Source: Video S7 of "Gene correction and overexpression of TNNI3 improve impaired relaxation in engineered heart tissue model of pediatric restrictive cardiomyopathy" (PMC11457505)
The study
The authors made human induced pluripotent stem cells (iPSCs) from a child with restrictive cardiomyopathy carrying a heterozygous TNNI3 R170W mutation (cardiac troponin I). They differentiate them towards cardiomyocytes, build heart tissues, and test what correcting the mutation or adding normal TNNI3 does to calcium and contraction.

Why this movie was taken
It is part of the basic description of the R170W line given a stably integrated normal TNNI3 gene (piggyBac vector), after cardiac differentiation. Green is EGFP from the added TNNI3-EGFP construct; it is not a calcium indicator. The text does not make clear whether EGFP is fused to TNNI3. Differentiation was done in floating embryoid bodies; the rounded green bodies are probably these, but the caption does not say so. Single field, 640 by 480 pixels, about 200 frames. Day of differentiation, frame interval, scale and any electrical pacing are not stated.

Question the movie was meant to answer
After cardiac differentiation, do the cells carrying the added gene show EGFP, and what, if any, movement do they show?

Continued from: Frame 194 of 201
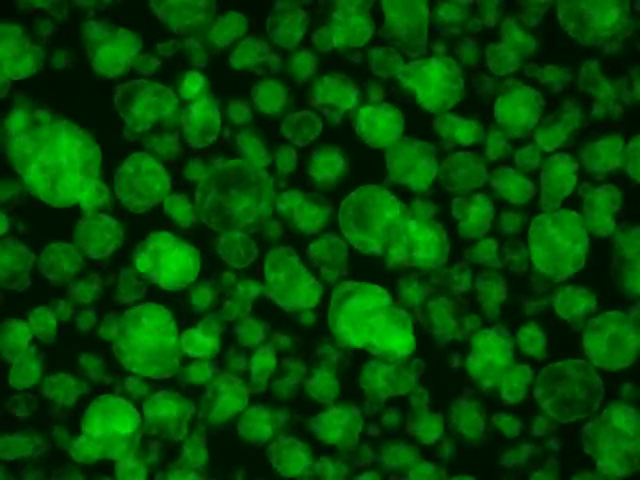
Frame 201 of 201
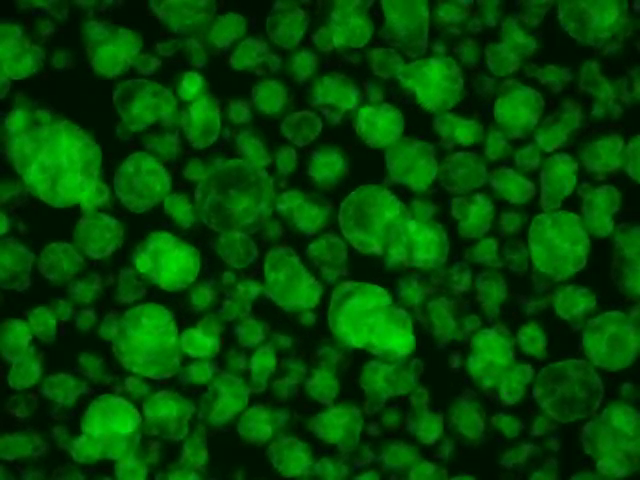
The second group completes its fifth outward stroke. The lobed body swings farther from the elongated body until about frame 199, and the small, strongly EGFP-positive body is drawn the same way; in the last frames both begin to ease back. The displacement is large again, so the five strokes run strong, weak, strong, weak, strong. The elongated body shifts the opposite way as before, so coupled cardiomyocytes pulling on attached tissue fit better than drift. The rounded body joined to the smaller elongated one is returning, about halfway back by frame 199.

The large lobed body keeps its drawn-in outline. Its onsets near frames 8, 49, 88, 129 and 169 are about 40 frames apart, so the movie ends within its expected pause.

EGFP persists in the visible bodies, and at least a dozen of them have moved repeatedly and reversibly, each on its own schedule. These cells thus keep the reporter after differentiation and many clusters very likely beat, but the movie cannot show whether added TNNI3 improves relaxation.

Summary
These are probably floating embryoid bodies in which coupled cardiomyocytes deform the whole aggregate when calcium releases troponin I's block on actin. Relaxation follows calcium removal. The visible bodies carry EGFP from frame 1 to frame 201, with no sustained change during movement.

Many bodies beat, each at its own rate. The large lobed body pushes its free end outward near frames 8, 49, 88, 129 and 169, every 39 to 41 frames. Each push takes two to four frames to near full displacement; half the return is made by about frames 17, 56, 96, 137 and 177. A second group, a lobed body with a small bright neighbour and an elongated one, beats near frames 19, 64, 109, 151 and 194, alternately strongly and weakly. The folded body near the centre beats seven times, about every 29 frames. A rounded body with smaller lobes beats about every 32, a rounded body joined to an elongated one about every 47, and a body at the field edge about every 51. The dim, probably cystic body moves less regularly, near frames 68, 136 and 182. Some smaller bodies are only pulled by their neighbours. Without a frame interval, beat rate and relaxation speed are unknown.

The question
The movie answers it in large part. EGFP is clearly present in many bodies after differentiation (frames 1, 49, 96, 138 and 201), so the reporter is still expressed, or at least its protein persists. Bodies without EGFP would be invisible, so the positive fraction is unknown. At least a dozen EGFP-positive bodies move repeatedly and reversibly, very likely by spontaneous beating. The large lobed body (frames 8–17, 49–61, 88–102, 129–144 and 169–184), the second group (19–34, 109–128) and the folded body (for example 68–80 and 126–136) give strong evidence. Their different intervals make one pacing stimulus capturing all of them unlikely; in two of the study's calcium movies recorded under 1 Hz stimulation, most of the field fires together.

The movie does not identify which cells are cardiomyocytes, show that TNNI3 protein is made or reaches the sarcomere, or show any improvement in calcium handling or relaxation. No uncorrected R170W bodies appear for comparison.

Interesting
1. Neighbouring bodies keep different rhythms, from about 29 to about 51 frames in those that beat regularly. Separate pacemakers with different cell composition could explain this. The knobbed body has one gap nearly twice as long as the one before. Confidence is high that the rhythms differ, low about the cause. Longer, timed recordings with a red calcium or voltage dye, with and without pacing, would test it.

2. The second group alternates strong and weak beats (strong near 19, 109 and 194; weak near 64 and 151), most clearly in the lobed body and its small neighbour. Alternating calcium release is one explanation, as in other human iPSC cardiomyocytes (PMC11666346); excitation reaching part of the group only every second beat is another. Confidence is moderate, with five beats. Calcium imaging of each part, beat by beat, would separate these.

3. The large lobed body leaves its drawn-in shape in a few frames, returns more slowly, and is extended by more than half for only about a fifth of the cycle. Contracting regions may squeeze softer tissue outward, making the outward shape the contracted one. Confidence is moderate. Simultaneous calcium imaging and motion tracking, then blocking myosin with blebbistatin, would show whether calcium rises with the outward push and whether myosin drives it.

